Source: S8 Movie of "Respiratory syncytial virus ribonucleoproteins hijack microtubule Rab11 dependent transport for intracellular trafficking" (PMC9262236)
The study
The authors made a recombinant RSV that expresses a GFP-tagged nucleoprotein (GFP-N) alongside the normal one, so that viral ribonucleoproteins (RNPs: genome plus viral proteins) can be filmed in infected human cell lines, and ask how RNPs move through the cytoplasm.

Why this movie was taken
To film RNPs and Rab11a, a small GTPase marking recycling endosomes, in the same live cells. A549 cells transiently express mCherry-Rab11a and were infected with RSV-GFP-N for 18–20 h; no drug is mentioned. GFP-N labels RNPs (small dots) and also the larger viral inclusion bodies. Single panel, two colours merged. The caption calls RNPs green and Rab11a white, but the frames are red and white/grey; most likely red is mCherry-Rab11a and white is GFP-N, though this is not certain. White arrows, where present, were added by the authors. Spinning-disk confocal, one image every 0.07 s; the printed clock runs from 0.00 to 41.86 s. Scale bar 5 µm.

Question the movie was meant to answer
How do RNPs and Rab11a-labelled structures each behave over time, and what relation, if any, is there between them?

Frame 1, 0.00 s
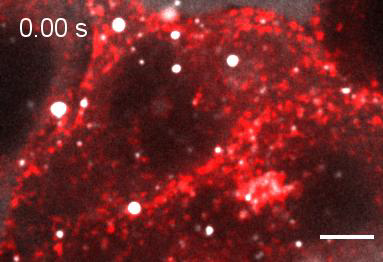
RSV-infected A549 cells late in the viral cycle have to move newly made RNPs from their sites of production to the plasma membrane, where virions assemble. In RSV infection, viral RNA synthesis is concentrated in inclusion bodies, liquid-like condensates rich in N and the phosphoprotein P. RNPs that leave them are too large to diffuse far through crowded cytoplasm, so directed transport would help. Rab11a, when GTP-bound, recruits effectors that link recycling endosomes to microtubule motors and myosin V, making these vesicles a plausible carrier. Filming both tests whether RNPs travel with Rab11a, merely meet it, or move independently.

At the start, infection is well established: GFP-N (taking the colour assignment as likely) fills smooth, round bodies up to about 1.5 µm across, as expected of inclusion bodies, alongside many much smaller dots that are candidate RNPs. Rab11a marks numerous vesicles, crowded around dark areas that are probably nuclei and along the cell edges, plus one dense cluster, probably a pericentriolar recycling compartment. GFP-N signal overlaps this cluster, and several small dots lie on or beside Rab11a vesicles elsewhere, while others sit apart. With vesicles this dense, some overlap is expected by chance; only shared movement would argue for attachment.

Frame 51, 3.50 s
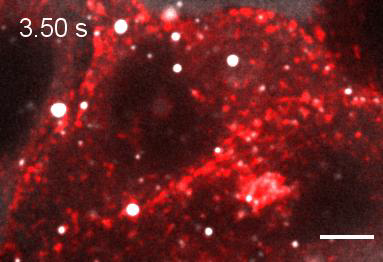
Most RNPs linger while a few race. Rab11a vesicles rearrange within seconds: individual vesicles along the cell edges and between the nuclei cannot be matched from start to end, and a thin Rab11a streak several µm long appears, either a tubule or vesicles strung along a track. The dense Rab11a cluster stays put. The larger inclusion bodies shift only 0.1–0.3 µm, as expected for big condensates in crowded cytoplasm. The largest loses a small bulge by about 1.75 s; fusion with a smaller droplet, separation or passing overlap could all explain it.

Two candidate RNPs make straight runs too fast and too directed for diffusion, so motors probably pull them. Under the upper cell edge, a GFP-N dot covers about 3 µm toward the right-hand edge between 2.45 and 3.50 s, near 3 µm/s, with only weak Rab11a signal on it. At the left cell edge, the dot the authors mark leaves the neighbourhood of the largest inclusion body at 2.87 s and covers about 2 µm by 3.50 s, and Rab11a signal moves with it. Another dot inside Rab11a signal holds nearly still for about 3 s, then shifts roughly 0.8 µm in half a second. Most other small dots only jitter.

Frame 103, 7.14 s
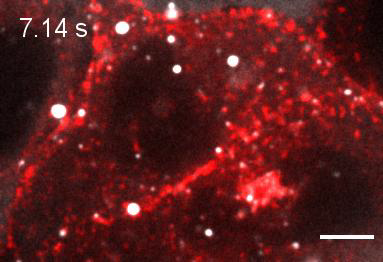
A candidate RNP now makes a long run along the left cell edge, showing that the cell has a continuous track there. The first dot the authors mark sets off near 4.06 s, passes straight over a resting dot by 4.7 s and beside a small inclusion body by 5.6 s, and reaches the Rab11a-rich strand higher up by 6.7 s: about 9.5 µm at 3.6 µm/s, motor speed. Rab11a signal accompanies it at first, but later cannot be separated from the crowded strand. The resting dot and the body are left behind, so the traffic does not drag them. A second, faint marked dot, over the other nucleus, moves about 1.3 µm between 4.7 and 5.25 s.

Most candidate RNPs stay local. Over one nucleus, a Rab11a streak appears beside a small GFP-N dot by about 5.3 s, then shortens and separates slightly, while the dot barely moves: an encounter without visible transport. Another dot stays at the end of a short, curved Rab11a structure for roughly 2 s, tethered or a chance neighbour.

Two smaller inclusion bodies drift gradually by 0.5–0.8 µm, more than the largest. The Rab11a band between the nuclei becomes narrower and straighter, perhaps vesicles aligning on a cytoskeletal bundle.

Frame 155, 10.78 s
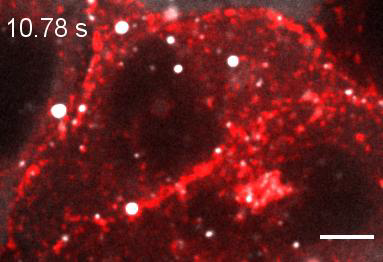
Candidate RNPs now move together with Rab11a at modest speed. Between the upper cell edge and the perinuclear vesicles, a small dot with both signals moves about 1.5 µm toward a nearby inclusion body, in successive steps of similar direction from about 8 to 10.8 s. Its average speed, roughly 0.5 µm/s, is slower than the runs seen earlier but fits stop-and-go transport of an RNP on a recycling vesicle, because the Rab11a signal keeps pace with it. Just above it, a second dot with Rab11a around it advances about 0.7 µm by 8.05 s, pauses, then reverses and covers about 1.5 µm by 9.3 s. A reversal along much the same line suggests opposing motors, or a switch of track.

Other pairs behave differently. The Rab11a streak over the nucleus vanishes by 10.8 s while its GFP-N dot barely moves, weakening the case for stable attachment there. The dot beside the short, curved structure keeps its partner as that structure changes shape.

The smaller body beside the largest inclusion shifts about 0.7 µm, then largely returns by 9 s, perhaps tugged by a transient link. Another body at the upper edge fades while others stay bright, so it probably left focus. Rab11a vesicles nearby assemble into strands and an arc, probably along tracks.

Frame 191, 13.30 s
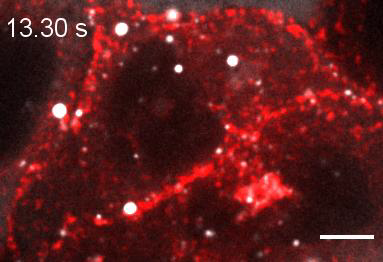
Rab11a vesicles line up on a shared path while most candidate RNPs stay put and a few feed along it. From about 12 s, scattered vesicles over the second nucleus form a strand, and by 13.3 s a beaded arc nearly 10 µm long reaches the cell edge, probably following microtubules or the border between two cells. A GFP-N dot becomes distinct beside the pale Rab11a patch on this arc by 12 s, then holds still, so Rab11a contact does not by itself mean transport.

Two dots join the Rab11a band between the nuclei. One moves along the flank of the inclusion body at the band's lower end and continues onto the band, about 2.4 µm between 10.64 and 12.32 s, while the body stays put. Another appears over the nucleus and slides about 1.3 µm onto the band by 12.1 s. Neither carries distinct Rab11a before it arrives, so the track, rather than the vesicle, may be what they share.

The RNP that ran earlier toward the nearby body slows, then fades by about 12.5 s; it may have left focus. At the right-hand cell edge, a dot with Rab11a nearby travels about 1.3 µm between 11.8 and 12.7 s, 1.6 µm/s, then stops, a motor-like burst.

The faded upper-edge inclusion body brightens again in place, supporting a focus change rather than dissolution.

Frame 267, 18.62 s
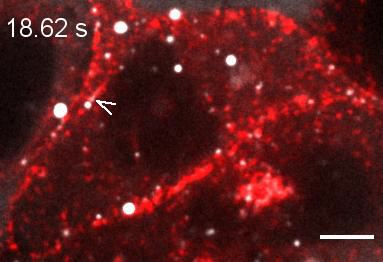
A candidate RNP now runs with Rab11a in isolation, the cleanest sign so far of shared transport. The dot the authors mark starts near the inclusion body at the upper edge at 16.87 s and crosses over the nucleus, where few other vesicles lie, covering about 4.6 µm by 18.27 s at 3.3 µm/s. A compact Rab11a spot travels with it throughout. This fits an RNP carried by a recycling vesicle on a motor, although the track is unlabelled. Another marked run begins when a faint GFP-N object peels away from a resting dot beneath the upper edge at about 14.6 s and moves nearly 2 µm by 15.3 s.

Along the left edge, a bright dot among Rab11a vesicles moves about 1.3 µm between 16.73 and 17.57 s, at 1.5 µm/s, and blends into the small inclusion body. That body had itself shifted about 0.8 µm the same way between 15.96 and 16.87 s, then nearly stopped. By 18.62 s a fainter, elongated signal with Rab11a projects from the far side; it may be the dot continuing, or a faint dot that already lay there.

Elsewhere, RNPs hold position while Rab11a remodels. The GFP-N patch on the arc sharpens near 14.5, 16 and 17.1 s and blurs between, as an object crossing focus would. The Rab11a streak over the nucleus is back beside the same dot.

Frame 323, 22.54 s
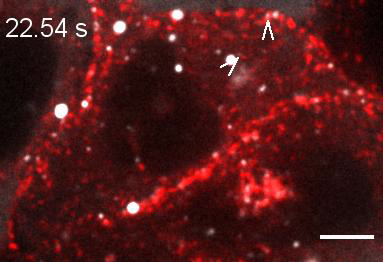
Candidate RNPs keep alternating between brief, fast travel and stationary contact with Rab11a. At the left edge, the elongated GFP-N signal beside the small inclusion body reaches about 2 µm, detaches near 18.9 s and moves on with Rab11a beside it, about 2 µm further by 20 s, near 2 µm/s, following the authors' arrows. The body stays put, so either traffic passed it or an RNP left its surface; the images cannot separate these.

Near the lower left cell edge, a dot runs about 4.4 µm past a resting dot toward the base of the cell between 19.1 and 20.1 s, at 4.5 µm/s. From 20.4 to 21.2 s a similar dot runs back about 3.4 µm along nearly the same line, now with a faint Rab11a spot. If they are one particle, it reversed; if not, the track carries both directions. At the upper edge, a newly marked dot moves with Rab11a for about 1.6 µm between 22.19 and 22.54 s.

On the Rab11a patch of the arc, the GFP-N dot is sharp from 20.2 to 21.6 s and blurred before and after, so it more probably crosses focus than runs in. Over the nucleus, Rab11a lies on one side of the persistent dot at 19.95 s and beyond it by 22.54 s, while the dot shifts only about 0.5 µm, suggesting that vesicles pass it on a shared track.

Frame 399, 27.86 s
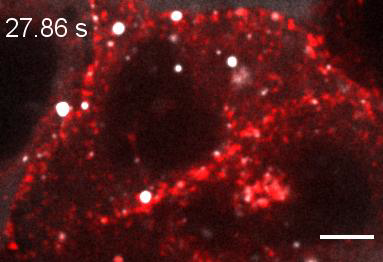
An inclusion body now travels with, or along, the Rab11a-rich band between the nuclei. The body at the band's lower end is already creeping by 22.5 s and covers about 1.4 µm along the band by 27.86 s, about 0.26 µm/s, roughly a tenth of the speed of running RNPs. Other large bodies move little, so cell drift cannot explain this; motor pulling or cytoskeletal flow probably could.

A faint candidate RNP, marked by the authors beneath the upper edge, runs about 2.8 µm between 24.78 and 25.76 s at nearly 3 µm/s, and no Rab11a signal moves with it. Either it travels without Rab11a, or it carries too few tagged molecules to detect; untagged Rab11a would be invisible here.

On the arc, the GFP-N dot is sharp again at the Rab11a patch from 23.0 to 26.5 s, then blurs and is lost by 27.5 s. Its repeated return to nearly the same place, with a pale blur in between, favours refocusing of one object over repeated arrivals. The neighbouring dot stays while the patch thins and the arc breaks into scattered vesicles.

Over the nucleus, Rab11a leaves the lower side of the persistent dot and reappears beyond its upper side, while the dot stays put, supporting passing traffic rather than stable attachment.

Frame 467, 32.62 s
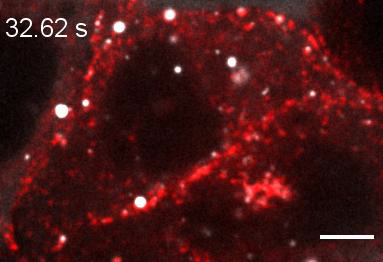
Contact with Rab11a and movement stay uncoupled here, while some inclusion bodies themselves shift. Near the arc, a bright GFP-N dot is sharp again from about 29.05 to 32.62 s, wandering only about 0.5 µm. A blurred pale patch lay almost at the same spot at 28.63 s, so the object came into focus rather than running in; it lies a little over 1 µm from the earlier site on the Rab11a patch, so it may be the same object. Its Rab11a-associated neighbour shifts about 0.7 µm by 28.63 s, stays local, then fades.

Near the lower left cell edge, a dot brightens and a curved Rab11a tail lies against it by 31.85 s, but the dot barely moves, probably another meeting with a tubule or lined-up vesicles. The persistent dot over the nucleus fades after 31 s.

The inclusion body on the band pauses until 30.24 s, steps about 0.7 µm back toward the band's lower end within about a second, then rests. One at the upper edge instead drifts steadily by about 0.5 µm. The step suggests intermittent pulling, the drift slower cytoplasmic or cortical flow.

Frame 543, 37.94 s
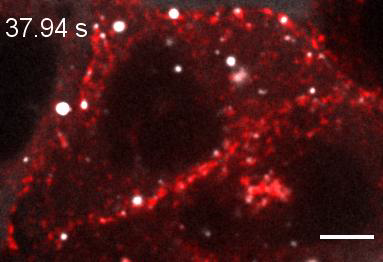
Fast runs continue on candidate RNPs that show little or no Rab11a, while other RNPs meet Rab11a and stay put. From 32.83 to 33.81 s a GFP-N particle leaves the Rab11a band and crosses the nearby nucleus, about 3.2 µm at 3.2 µm/s, with no clear Rab11a moving with it. From 36.26 s another passes near the inclusion body on the band, covers about 3.3 µm at 2 µm/s and slows at the band. Beneath the upper edge, a stretched dot sets off at about 37.2 s and travels about 2.5 µm toward the right-hand edge by 37.94 s, at 3.3 µm/s; it can be followed from image to image. Since Rab11a is only partly tagged and the signals are faint, these runs do not prove Rab11a-free transport.

The curved Rab11a tail beside the lower-left dot is gone by 35.28 s, while the dot moves less than 0.4 µm, so that contact was temporary. On the arc, one dot keeps Rab11a signal around it until 37.03 s, then lies slightly apart from the strand. An elongated GFP-N particle with no clear Rab11a turns from oblique to nearly horizontal but barely travels; it may be two joined RNPs or a filament.

The inclusion body at the upper edge moves back about 0.4 µm by 34.4 s, then stops. The one on the band appears smaller, probably leaving focus.

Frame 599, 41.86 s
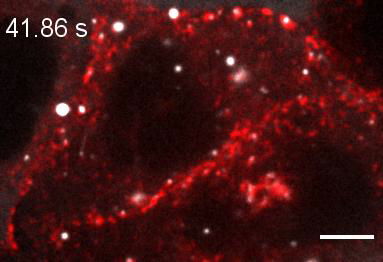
Candidate RNPs keep running until the end, some with Rab11a and some without. Beneath the upper edge, the dot that ran toward the right-hand edge separates into two by 38.29 s: one part stays and fades, the other runs back about 2 µm by 39 s at 3 µm/s. Two particles that travelled together, or met, would look the same. At the left edge, the dot marked by the authors moves about 2 µm upward between 38.22 and 38.78 s, near 3.6 µm/s, with Rab11a signal keeping pace. The bright dot just above the arc barely moves until 38.57 s, travels about 1.6 µm toward the paired dots at the right-hand edge by 39.90 s, near 1.2 µm/s, then nearly stops. Rab11a is unclear beside it at 39.27 s but trails it at 39.90 s, so shared transport is possible, not shown.

A GFP-N filament about 2 µm long, with a brighter spot at its rear end, moves up along the left edge during the last second, about 1.6 µm, keeping its length. It carries no clear Rab11a and may be a viral filament or a stretched RNP under transport.

The inclusion body on the band becomes pale and blurred, supporting loss of focus. Overall, RNPs mostly linger and meet Rab11a often; the few runs are fast, and Rab11a visibly travels with some of them.

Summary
Late in RSV infection, RNPs must reach the plasma membrane, and Rab11a recycling vesicles, which can recruit motors, are plausible carriers. Throughout, GFP-N (likely colour assignment) labels large inclusion bodies and small candidate RNPs. Rab11a vesicles rearrange within seconds, lining up into a band between the nuclei by 10.78 s and a beaded arc by 13.30 s, while their dense perinuclear compartment stays in place.

Most candidate RNPs stay local for seconds, even as Rab11a membranes touch and leave them. A minority make straight runs of 2–10 µm, mostly at 2–4.5 µm/s: along the left edge (4.06–6.7 s, about 9.5 µm), over the nucleus (16.87–18.27 s), out and back near the lower left edge (19.1–21.2 s), off the band (32.8–33.8 s) and beneath the upper edge (37.2–39 s). Slower, stepwise travel also occurs, about 0.5 µm/s at 8–10.8 s and 1.2 µm/s at 38.57–39.90 s. These speeds fit motors, although neither motors nor tracks are labelled; in the companion movie of a nocodazole-treated cell, the same search for straight runs finds none, against 16 in an equal time here, which points to microtubules (one cell each). Most inclusion bodies move little. Several objects fade or reappear because they cross the focal plane.

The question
The movie answers this largely. Rab11a structures are highly dynamic, whereas candidate RNPs mostly linger and occasionally run. The two meet often, but contact does not predict movement: the dot over the nucleus keeps its position while Rab11a comes and goes (5.3–27.86 s). Rab11a nevertheless travels with several running RNPs. The best case crosses over a nucleus at 16.87–18.27 s with a compact Rab11a spot beside it throughout; others are at the left edge (2.87–3.5, 18.9–20 and 38.22–38.78 s) and near the upper edge (8–10.8 s). Some fast runs show no detectable Rab11a (24.78–25.76 and 32.83–33.81 s), which may mean untagged Rab11a or another carrier. Shared transport is therefore supported for some RNPs. Permanent attachment and a requirement for Rab11a are not shown by this movie, because vesicles are dense and Rab11a is not perturbed. In other work, the viral polymerase L binds active Rab11a, and blocking that contact shortens RNP displacement (PMC13456277).

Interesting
1. An inclusion body moves about 1.4 µm along the Rab11a-rich band (22.5–27.9 s), then steps back about 0.7 µm after 30.24 s. Condensates may be tugged by motors or cytoskeletal flow. The movement is fairly certain, its cause is not. Label microtubules and actin, then acutely depolymerise each.

2. A diffuse GFP-N patch beside an upper inclusion body becomes more than twice as bright and more compact between about 16 s and the end, while the surrounding signal bleaches. Rab11a signal lies there but does not rise with it. RNPs could be gathering, or an object could be rising into focus; my confidence is low. Fast volumetric imaging followed by correlative electron microscopy would distinguish these.

3. Some GFP-N particles are elongated: one turns with little travel by 37.94 s, and one about 2 µm long moves as a unit along the left edge at about 1.6 µm/s in the last second, without clear Rab11a. They could be joined RNPs or viral filaments; filament-like structures carrying RSV G lengthen and shorten inside cells at 2 µm/s or more (PMC5610308). The shapes and the movement are fairly certain, the identities weak. Surface labelling of viral F or G in live cells, with super-resolution imaging, would test this.

